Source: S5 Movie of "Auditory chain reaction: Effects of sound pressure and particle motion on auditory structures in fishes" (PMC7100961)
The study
The authors place freshly euthanised fish (goldfish and the cichlid Etroplus canarensis) in a water-filled tube-like tank with a shaker at each end, and use synchrotron X-ray phase contrast radiography to film the otoliths, swim bladder and, in goldfish, the Weberian ossicles, which link swim bladder and inner ears.

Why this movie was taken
It is a close view of two Weberian elements, scaphium and claustrum, in a goldfish in lateral view. Left and right sides overlap in projection; labels and white arrows mark both pairs. A 200 Hz pure tone is given with the shakers in phase (0°), the setting meant to maximise sound pressure at the tank centre. Grey levels are X-ray contrast; there is no stain. Recorded at 198 frames per second, so the slight mismatch with 200 Hz samples one 5 ms oscillation at about 100 positions: motion looks slowed, not real time. The authors' movies include short silent periods before and after the tone. Original pixel size 3.67 µm; no scale bar or clock in the frames shown. Sound level not stated for this movie.

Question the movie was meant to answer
Do the scaphium and claustrum move during the tone, and if so, in which direction and how much does each move?

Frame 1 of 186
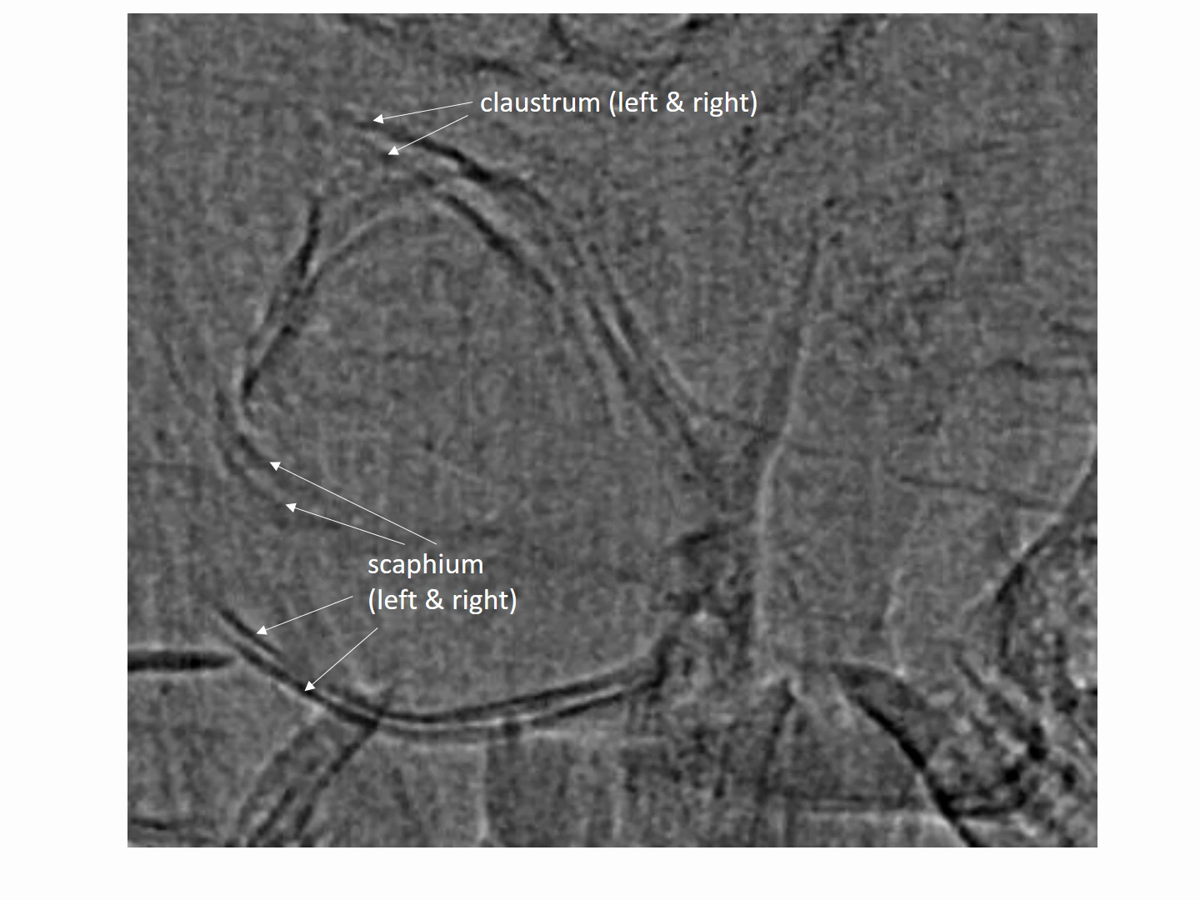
The last links of the goldfish's Weberian chain, the paired scaphia and claustra, lie between the swim bladder pathway and the inner ear. From other work on otophysan fishes, pressure makes the gas-filled swim bladder pulsate. Its wall pulls on the tripus, and ligaments and the small intercalarium pass the motion to the scaphium. This cup-shaped bone pivots on the vertebral column and displaces perilymph in the sinus impar, which in turn drives endolymph toward the saccules. The claustrum borders the same fluid space, but whether it is driven, follows passively or simply stiffens the wall is less certain.

Here each bone appears as paired thin contours because left and right overlap: the scaphia bound the rounded outline below and on one side, and the claustra arch over its top. The soft tissue and fluid between them give little contrast. Since the fish is freshly dead, any movement will be passive mechanics, without muscle or neural control. The in-phase tone should favour pressure, and so test the swim bladder route.

The contours are crisp and continuous, with the bones apparently intact and in place. The fish is probably in the silent lead-in, but one frame cannot separate rest from an instant of oscillation, so it serves as the positional reference.

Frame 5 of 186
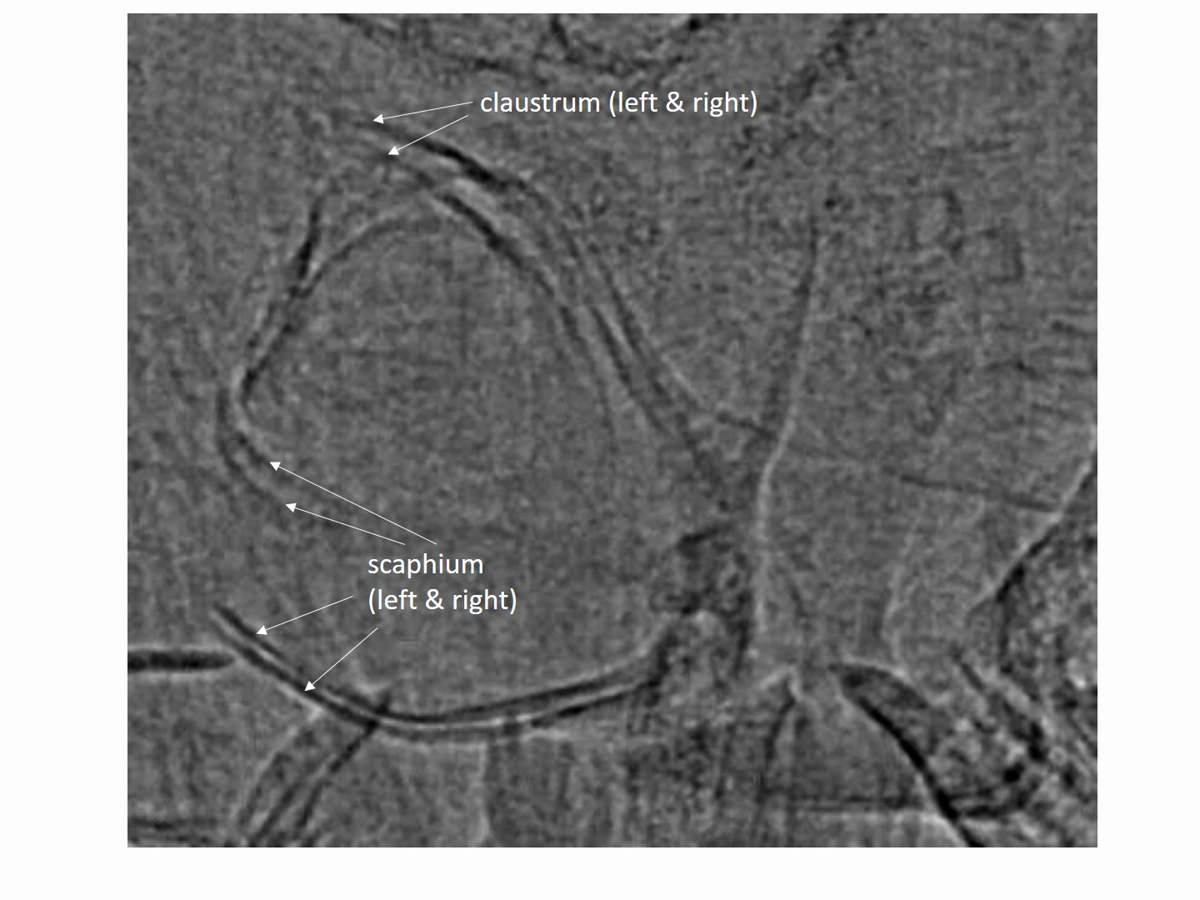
The scaphia and claustra show no resolvable displacement over this short interval. The scaphia's lower paired contours and free tips keep their place against the neighbouring vertebral elements, and the claustral arches keep their spacing over the top. Slight changes in how sharp the thin edges look are no larger than the frame-to-frame grain, so they do not indicate pivoting or bending.

This fits a chain at rest in the silent lead-in, held by passive ligament and joint tension, with no net swim bladder pull reaching the scaphia. It does not yet prove silence. Some shown frames are repeats, and the rest probably skip several camera frames, since in the authors' companion goldfish movie one apparent 200 Hz cycle takes about 15 shown frames. These four steps would therefore cover roughly a quarter of a cycle. A large swing should already have begun to show, but a small one near a turning point could still look still. Stability over a full apparent cycle would settle it.

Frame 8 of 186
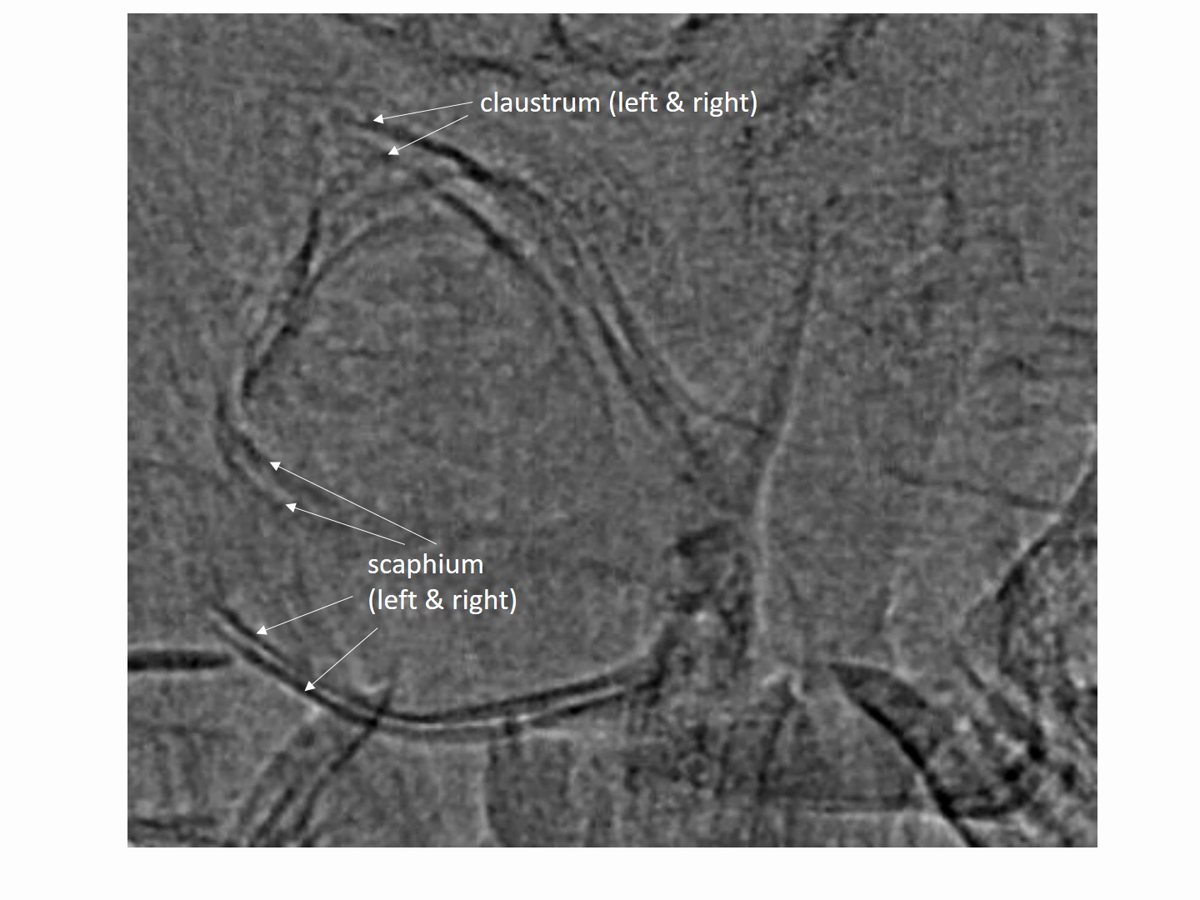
The scaphia and claustra still show no coherent movement, so the last links of the chain appear to remain at their passive resting position. The scaphia's free tips and lower contours hold their place, and the claustral arches keep their spacing as they run down toward the vertebral attachment. The small changes along these thin edges do not form a consistent pivot or shared direction, and they are no larger than the flicker between frames.

At about 15 shown frames to an apparent cycle, sampling has now covered almost half a 200 Hz oscillation since the first frame. From any starting phase, a steady swing would by now have passed through at least its own amplitude. A bone parked at a turning point can therefore no longer explain the stillness, unless the swing is too small to resolve. The tone has probably not begun.

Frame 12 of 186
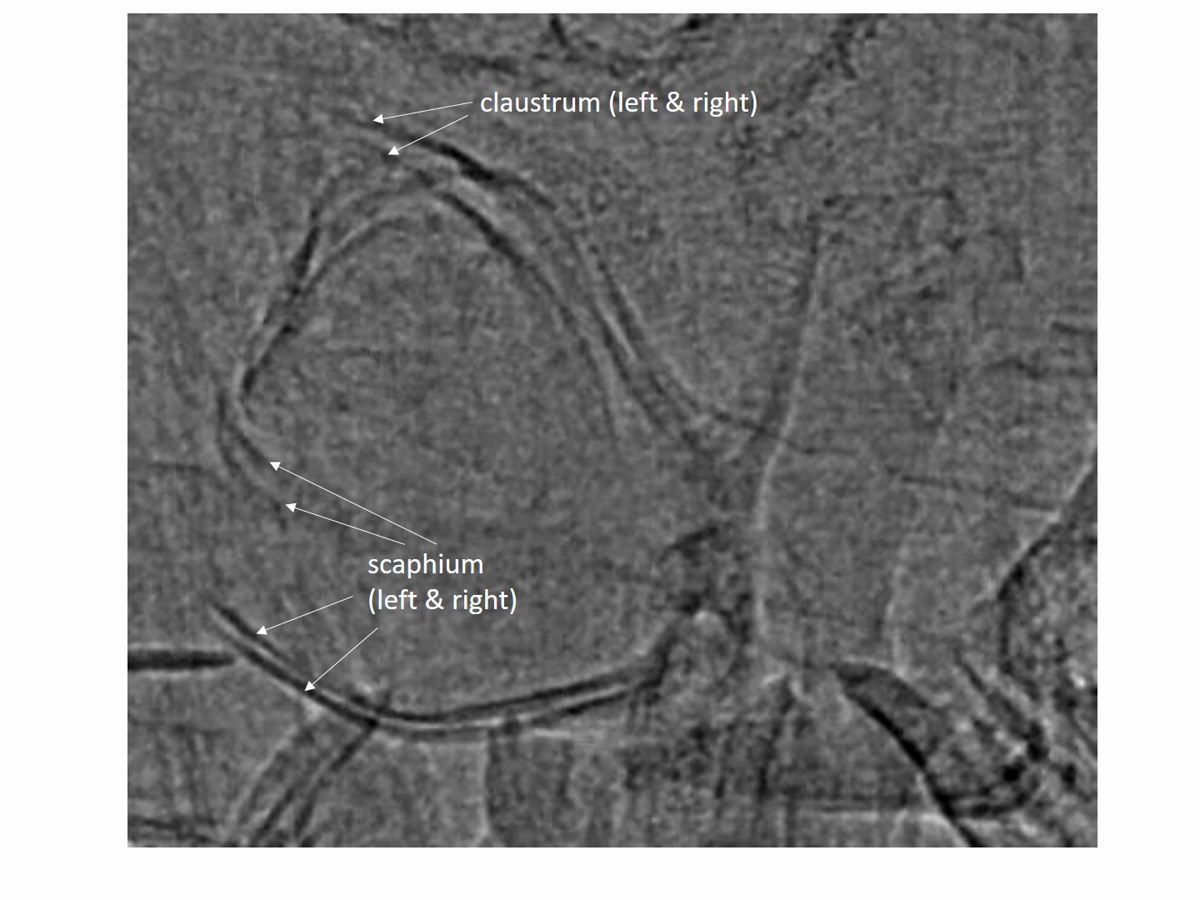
The scaphia and claustra still hold their resting positions, so no swim bladder pull large enough to resolve is reaching these end links of the chain. The scaphium's upturned edge keeps its place beside the claustra, the gap between it and the lower scaphial contours neither opens nor closes, and the claustral arches keep their spacing. Parts of the thin claustral limbs and the inner arch fade or sharpen, but these changes come and go without a shared direction, so they give no evidence of pivoting or bending. The whole field does creep very slightly, bones and surrounding tissue together, which is a shift of the specimen or image and not a movement of the chain.

Sampling has now covered about seven-tenths of an apparent 200 Hz cycle, enough for any steady swing to show most of its full travel. The fish is therefore probably still in the silent lead-in, its ossicles held by passive ligaments and joints. Only very small motion could remain hidden.

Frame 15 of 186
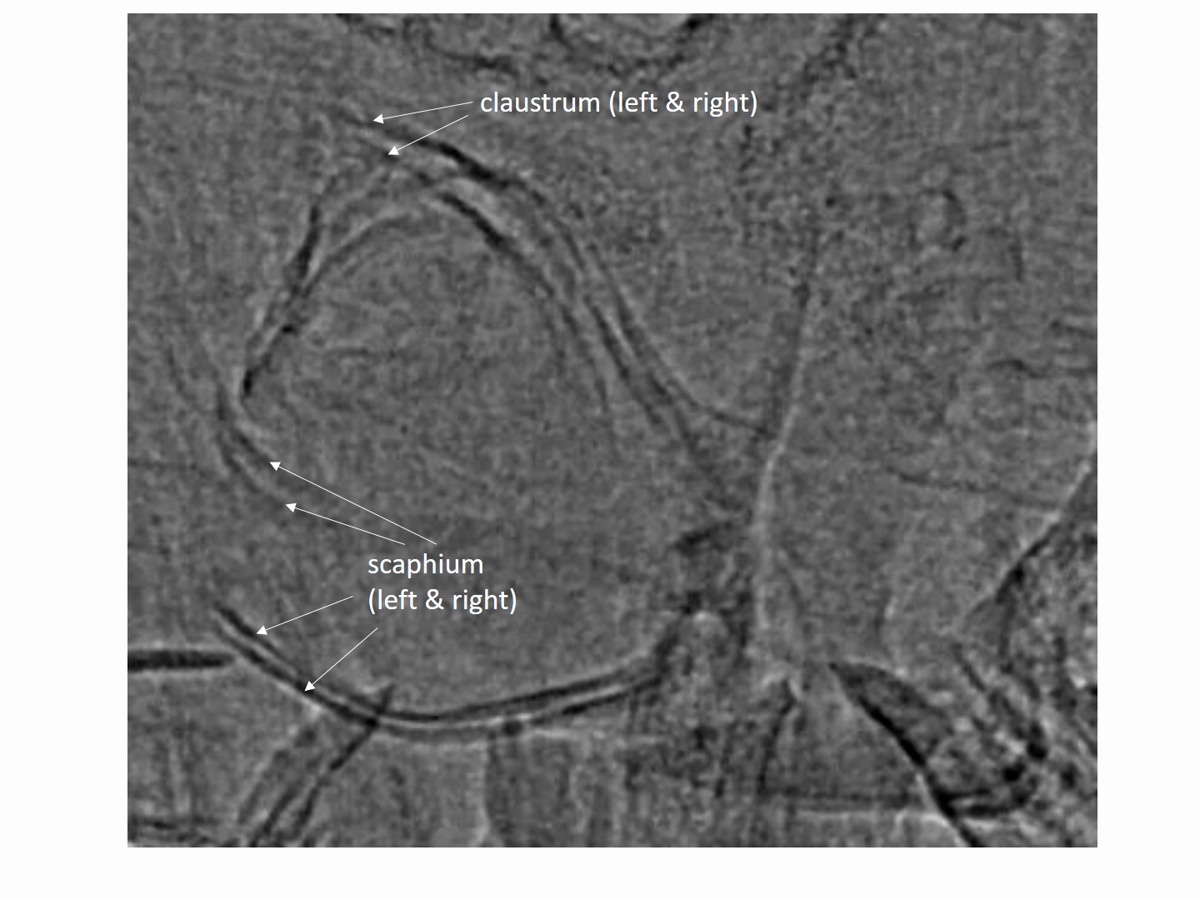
The scaphia and claustra remain at rest within the resolution of the movie, so no measurable swim bladder drive has reached the end of the chain. The scaphium's lower contours keep their curve and their distance from the neighbouring vertebral elements, and the claustral arches keep their spacing. The slender claustral limbs and the faint tissue edges behind them vary in sharpness from frame to frame, but without the shared displacement expected of a moving bone.

Sampling has now covered nearly a whole apparent 200 Hz cycle, so a steady swing would have gone almost its full travel up and down. Against the surrounding tissue the scaphium has strayed by only about a thousandth of its lower contour's length, which is measurement scatter. Rest in the silent lead-in, with ligaments and joints holding the ossicles passively, is now well supported. It says nothing yet about how either bone responds to the tone.

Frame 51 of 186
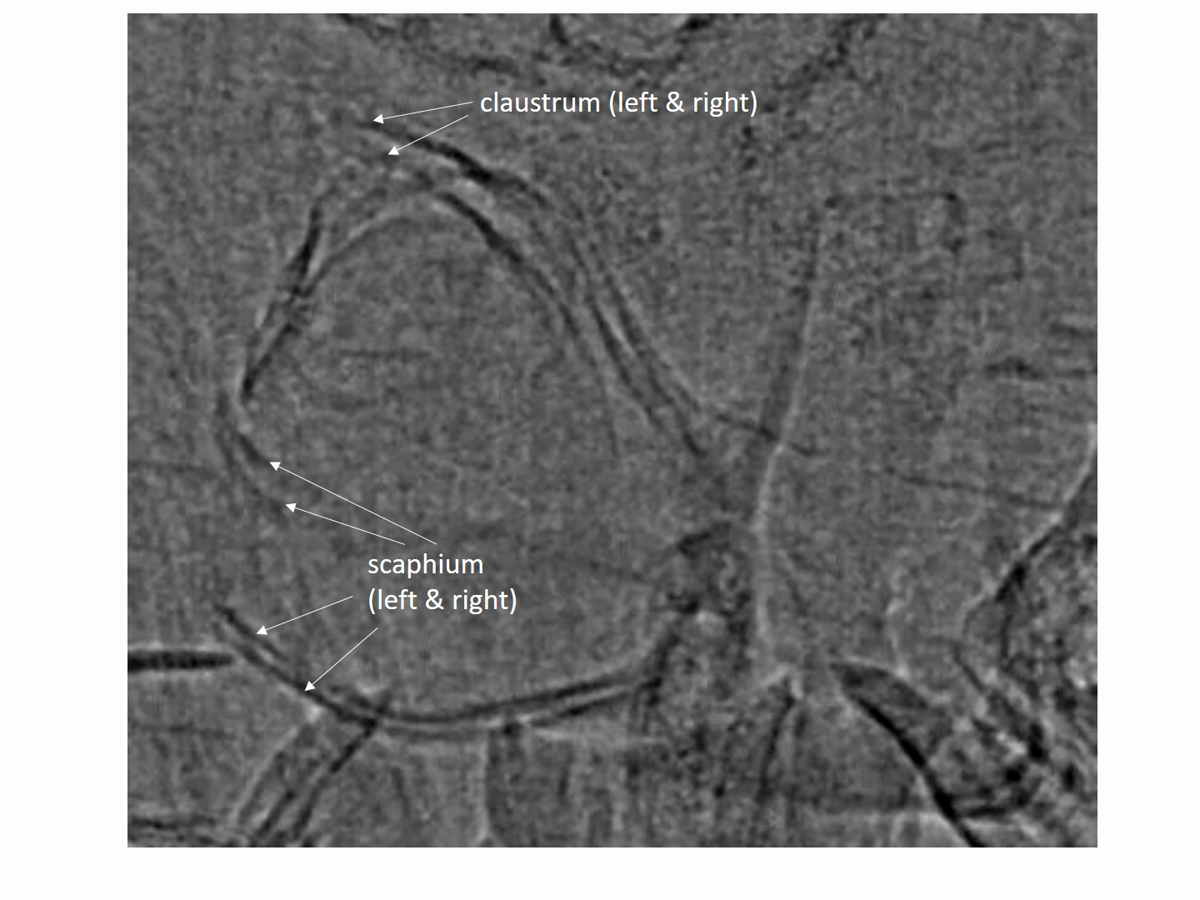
The tone has come on and the scaphium is now being driven. Its lower contours hold still until frame 25, are displaced dorsally at frame 27, reach their lowest position near frame 32, rise to the highest near 40 and sink again near 47. At frame 51 they are passing back through mid-swing on the way up, which is why this frame alone looks like rest. The full travel is about 2% of the length of the lower contour. The starting direction means little, because each apparent cycle is pieced together from samples of many real 5 ms cycles.

The swing reaches nearly full size within the first few frames and is centred on the resting position, as expected of a bone pushed and pulled around an elastic equilibrium. An unlabelled bony strip behind and below the scaphium, probably intercalarium or tripus, moves in step with it at a smaller amplitude. The tissue and bone directly beneath shift only about a tenth as far. The scaphium is therefore moved through the chain, probably by the swim bladder, and not simply carried by a shaking skeleton. The claustral arches barely move.

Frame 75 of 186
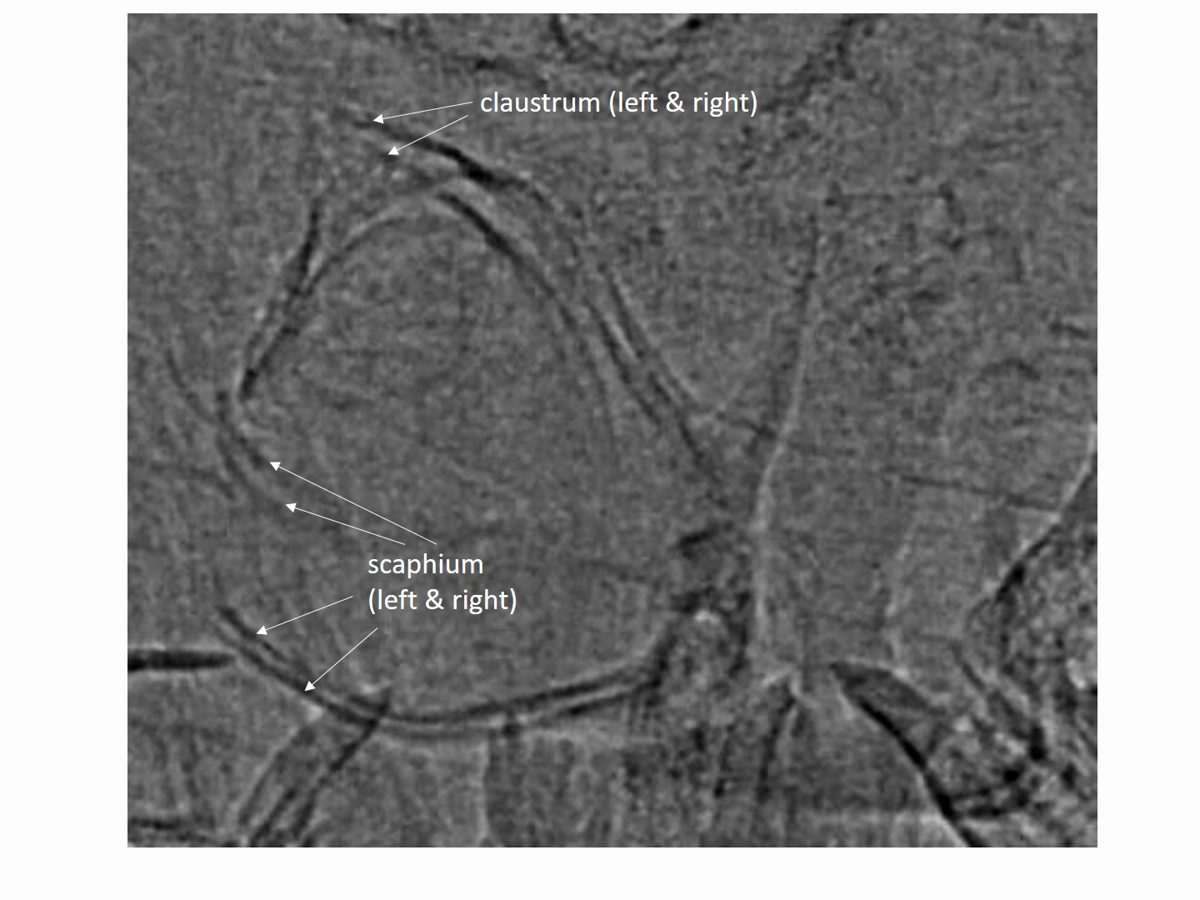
The scaphium keeps oscillating at full size, completing about one and a half further apparent cycles: highest near frame 55, lowest near 63, highest near 70. At frame 75 it is sinking through mid-swing, so its near-resting position is a passing moment and not stillness.

The whole projected outline moves together. The free tips, the long lower contours and the part close to the vertebral joint rise and fall by similar amounts and at the same phase, and the upturned edge below the claustra goes with them. A bone hinging in the plane of view at its posterior end would move far more at its free tips than near the joint, and this one does not. A swing largely out of the picture plane, about an axis running roughly along the body, would fit. From this side view that remains a guess, since only the dorsoventral part of such a swing can be seen. If the concave scaphium rocks against the fluid of the sinus impar in this way, each cycle would push and draw perilymph.

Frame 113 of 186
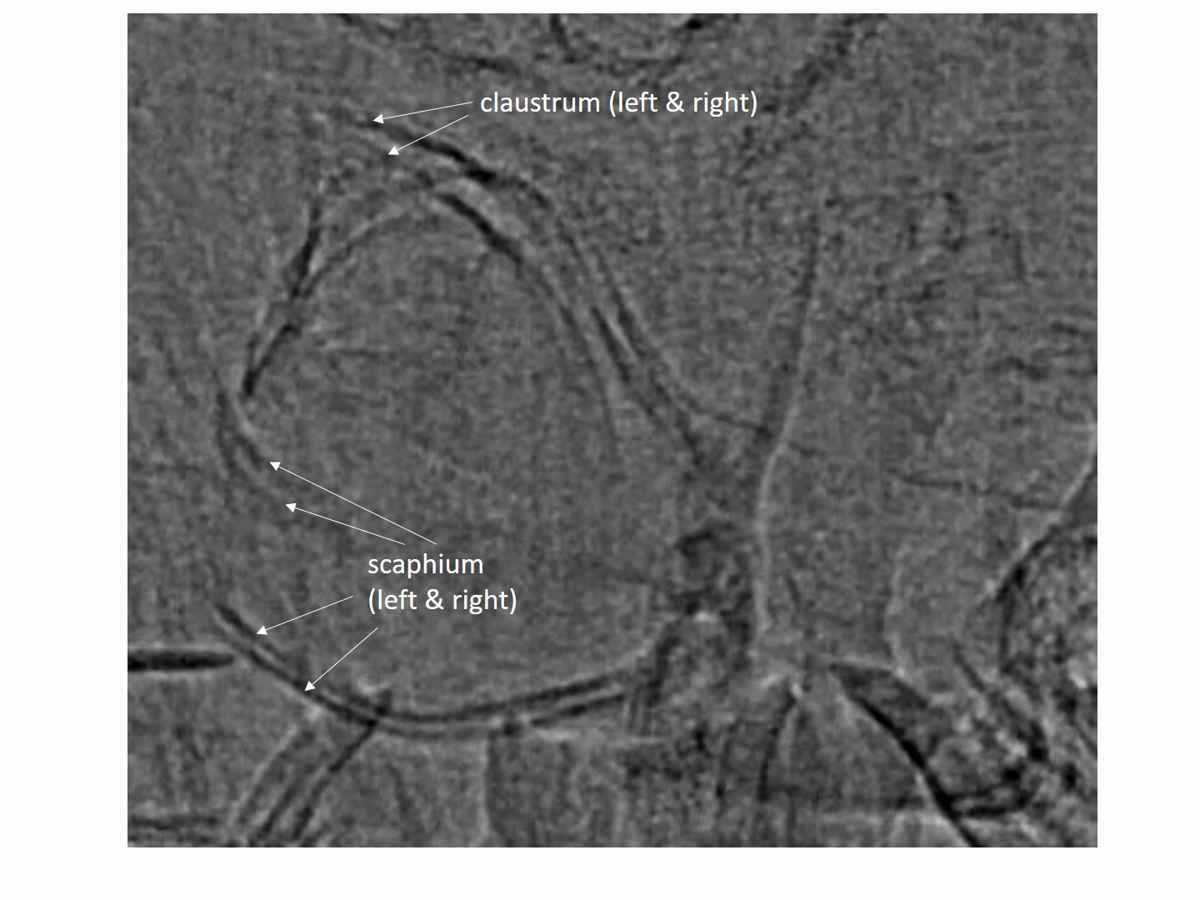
The scaphium goes through about two and a half more apparent cycles with no change of size or rhythm, lowest near frames 78, 93 and 109. At frame 113 it is rising through mid-swing. The drive is therefore steady, as a constant tone should give.

The claustrum behaves differently. Its arches shift in step with the scaphium but by less than a fifth as much, and most of that is shared with the surrounding tissue. Once the common shift is taken out, the arches move at most about 7% as far as the scaphium, and the nearby skull keeps a similar remainder; the claustral limbs move less still. In this view the scaphium is thus the moving part at the end of the chain, while the claustrum is nearly fixed to its surroundings. This agrees with anatomical work that gives the claustrum a supporting role in the wall of the sinus impar and not a transmitting one [PMC11737303]. Side-to-side motion of the claustrum would not show here.

